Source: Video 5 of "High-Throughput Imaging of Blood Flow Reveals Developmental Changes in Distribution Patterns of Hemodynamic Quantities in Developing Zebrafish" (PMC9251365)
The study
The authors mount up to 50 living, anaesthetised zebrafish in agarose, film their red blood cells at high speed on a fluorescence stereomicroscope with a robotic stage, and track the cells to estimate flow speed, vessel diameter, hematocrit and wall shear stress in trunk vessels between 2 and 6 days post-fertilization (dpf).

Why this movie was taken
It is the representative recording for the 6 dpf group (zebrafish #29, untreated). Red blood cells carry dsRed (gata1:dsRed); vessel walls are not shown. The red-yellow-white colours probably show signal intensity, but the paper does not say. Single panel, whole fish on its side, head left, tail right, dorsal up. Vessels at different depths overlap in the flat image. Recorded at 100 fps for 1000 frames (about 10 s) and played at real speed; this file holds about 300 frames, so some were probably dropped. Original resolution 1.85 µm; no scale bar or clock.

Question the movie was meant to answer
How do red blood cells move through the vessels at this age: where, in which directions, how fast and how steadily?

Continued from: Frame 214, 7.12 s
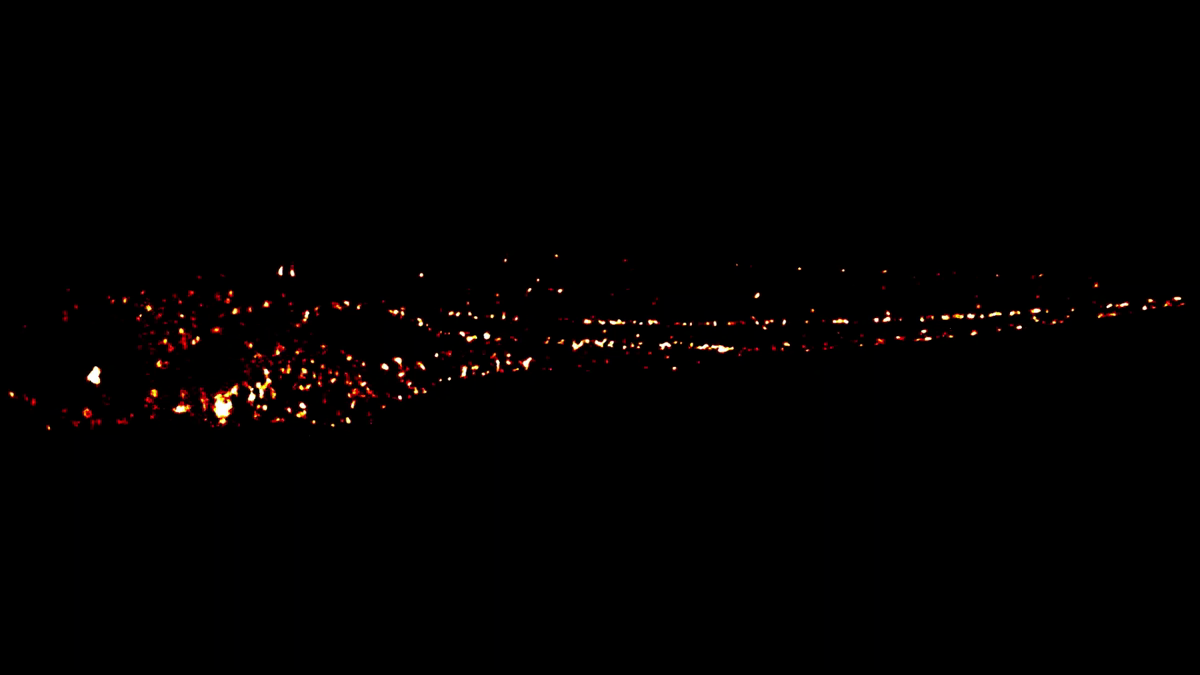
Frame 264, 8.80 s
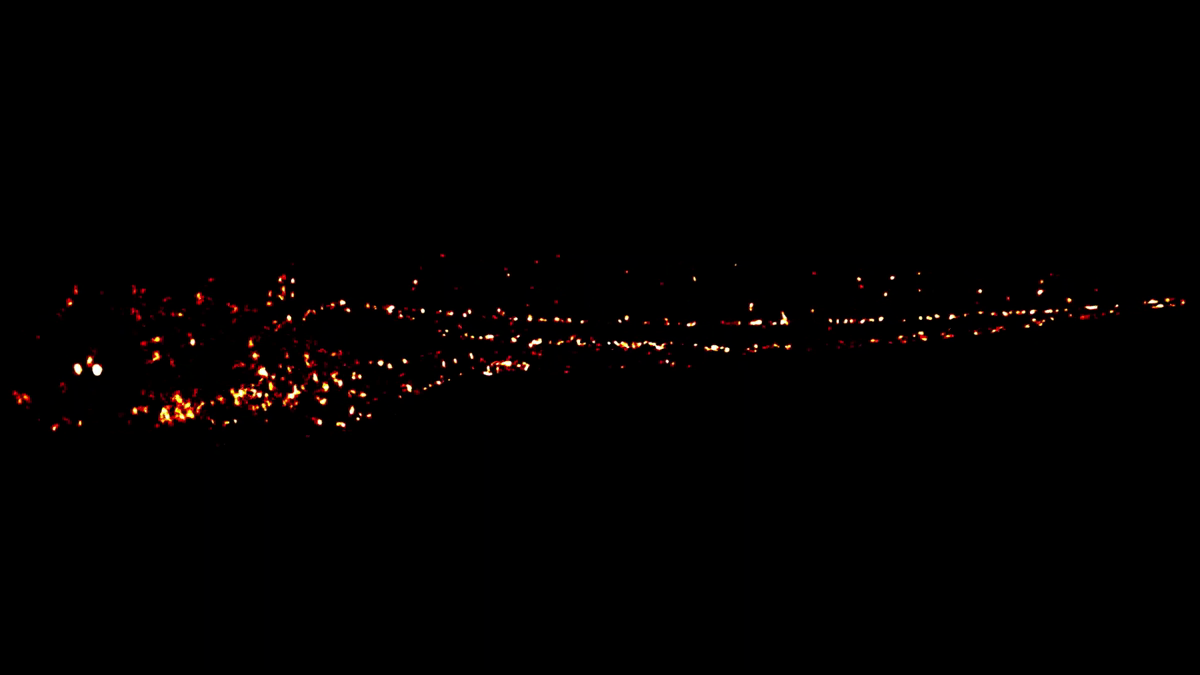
The heart keeps its rhythm of about 0.3 s per beat, and the chamber sequence repeats. Venous red cells build an oblique train into the presumed atrium from 8.56 to 8.63 s. By 8.70 s the mass lies ventral and forward, in the presumed ventricle, and it disperses forward by 8.80 s as ejection resumes. Aortic cells slow until 8.76 s and speed up again by 8.80 s.

Over the eye, cells packed at one centre at 8.53 s fan out along separate branches by 8.76 s, moving apart as distinct large spots. This is how blood would spread from a central hyaloid artery over the lens; the single cells again appear larger than those in the trunk, probably because the lens magnifies them.

The anterior trunk aorta is again well supplied with cells, with a short plasma gap behind the leading train. The axial vein runs headward at a steady, slower pace, and its dense train of 7.12 s has become a longer, looser file. Thus red-cell spacing keeps changing under steady pumping.

Farther back, a cell leaves the aortic train at its roof and is drawn upward into a thin dorsal branch from 8.66 to 8.80 s. It stretches as it enters, so this is probably an intersegmental artery about as narrow as the cell.

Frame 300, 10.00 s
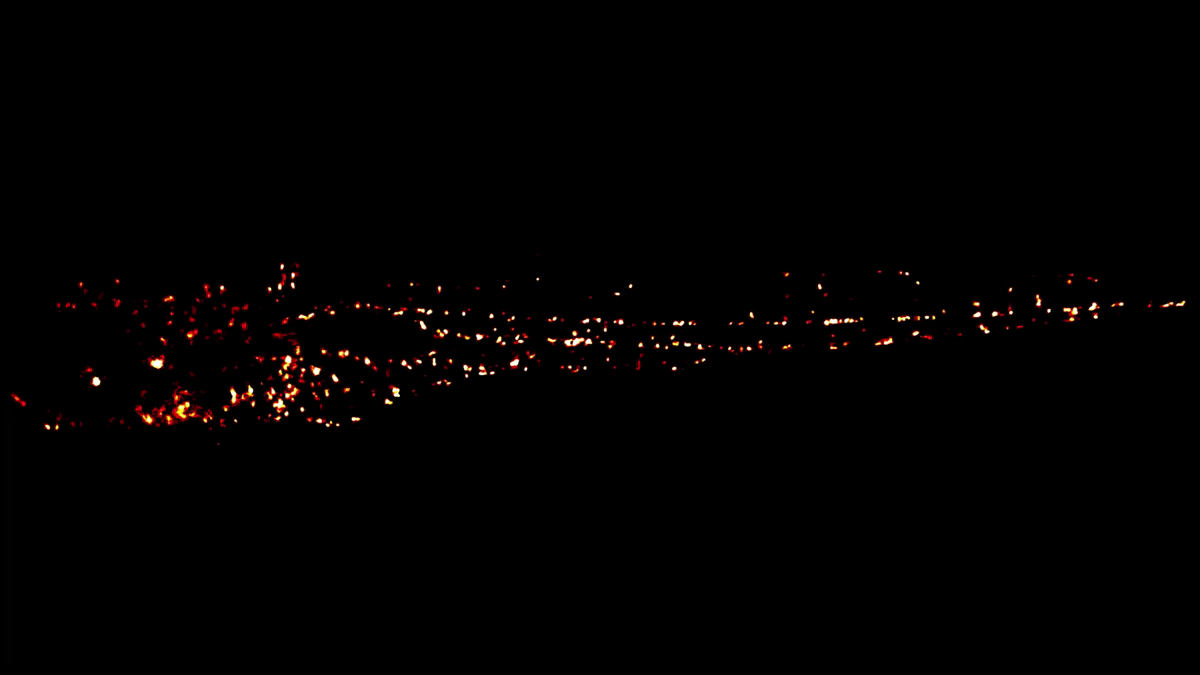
The heart ends the recording at the same pace, about 0.3 s per beat. Venous red cells pack into the presumed atrium from 9.73 to 9.83 s, lie ventral and forward in the presumed ventricle by 9.90 s, then break up from 9.97 s as ejection begins and the atrium starts refilling. The previous beat's load, still massed ahead of the atrium at 9.70 s, thins into a narrow dorsal file by 9.77 s. This fits the bulbus arteriosus draining into the gill-arch arteries.

The hyaloid vessels over the eye, almost empty of cells, receive a single new one at their centre from 9.93 s, before the ventricular mass breaks up. Entry there does not depend on ejection in any obvious way.

Aortic cells move fast until about 9.83 s, slow to their minimum by 9.97 s, and pick up again by 10.00 s, as in earlier beats. Axial vein cells drift headward with little change. The aortic and venous trains have again regrouped since 8.80 s. Pumping is therefore regular and flow directions persist, while local red-cell supply fluctuates, probably through uneven sharing at branches and uneven arrival from upstream.

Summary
The larva circulates gata1:dsRed red cells through a closed loop driven by the heart. Red cells gather in the presumed atrium, shift ventrally and forward into the ventricle, then disperse toward the gill arches, as at 0.10-0.30 s and again at 3.41-3.65, 6.82-6.96 and 9.73-9.97 s. The cycle recurs about every 0.3 s to the end, near 198 beats per minute, without a clear pause.

The aorta carries cells tailward in surges that follow each ejection almost at once. In the anterior trunk they slow to a little under half of peak speed between beats but do not stop. Toward the tail, mean speed falls about five-fold and the surges almost disappear. The axial vein returns cells headward at a third to a half of the aortic speed beside it, nearly steadily. Intersegmental vessels carry single cells slowly, some dorsally and some ventrally.

Red-cell supply fluctuates despite the steady rhythm. Plasma gaps pass down the aorta, as at 1.57-1.87 s, and the heart's loads were weak around 4.9-5.8 s and mostly larger after about 6.1 s. Over the eye, cells enter at one centre and fan out along branches that fit the hyaloid vessels of the lens. Chamber and vessel names rest on known anatomy.

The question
The movie answers most of this. Where: red cells occupy the head, eye, heart, liver and gut region, aorta, axial vein, intersegmental and dorsal vessels. Directions: tailward in the aorta, headward in the vein, and headward along parts of the ventral gut vessel. Among the intersegmental vessels, several drain ventrally and others carry cells dorsally, consistent with the balanced mix of arteries and veins known from the zebrafish trunk (PMC6737902). How fast: mean speed is about 0.13 body lengths per second in the anterior aorta (about 0.09 to 0.19 within a beat), 0.025 near the tail and 0.04-0.05 in the vein. If the larva is about 4 mm long, which is assumed, these are roughly 0.5, 0.1 and 0.15-0.2 mm/s. Isolated aortic cells can be followed from frame to frame, so dropped frames do not hide the trunk flow, although in the head and the arch behind it cells overlap too much. How steadily: the heart and aortic pulse are regular; cell spacing is not. Vessel diameter and shear stress cannot be read from this movie.

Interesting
1. The heart receives uneven red-cell loads at a constant rhythm. Venous return probably delivers cells in clumps, so local hematocrit would vary within seconds. I am fairly confident of the variation, less of its cause. Imaging labelled plasma with red cells, and counting cells entering the atrium, would separate changing hematocrit from changing stroke volume.

2. The aortic pulse is damped along the trunk. Elastic arteries and the flow drawn off by each intersegmental artery could both contribute. At 8.66-8.80 s one cell stretched as it entered such a branch. In other work at 4 dpf, cells in these narrow vessels raise their resistance and so even out red-cell sharing (PMC5747476). I am confident of the damping, less of its cause. Measuring aortic diameter and speed together along the trunk would test it.

3. The eye's cells fan out from one centre over about half a second to a second, and their number varies widely without following the heartbeat. I am fairly confident these are hyaloid vessels, because the traced branches match the lens basket known at 5 dpf (PMC2169232); lens magnification is a guess. An endothelial reporter would settle it.

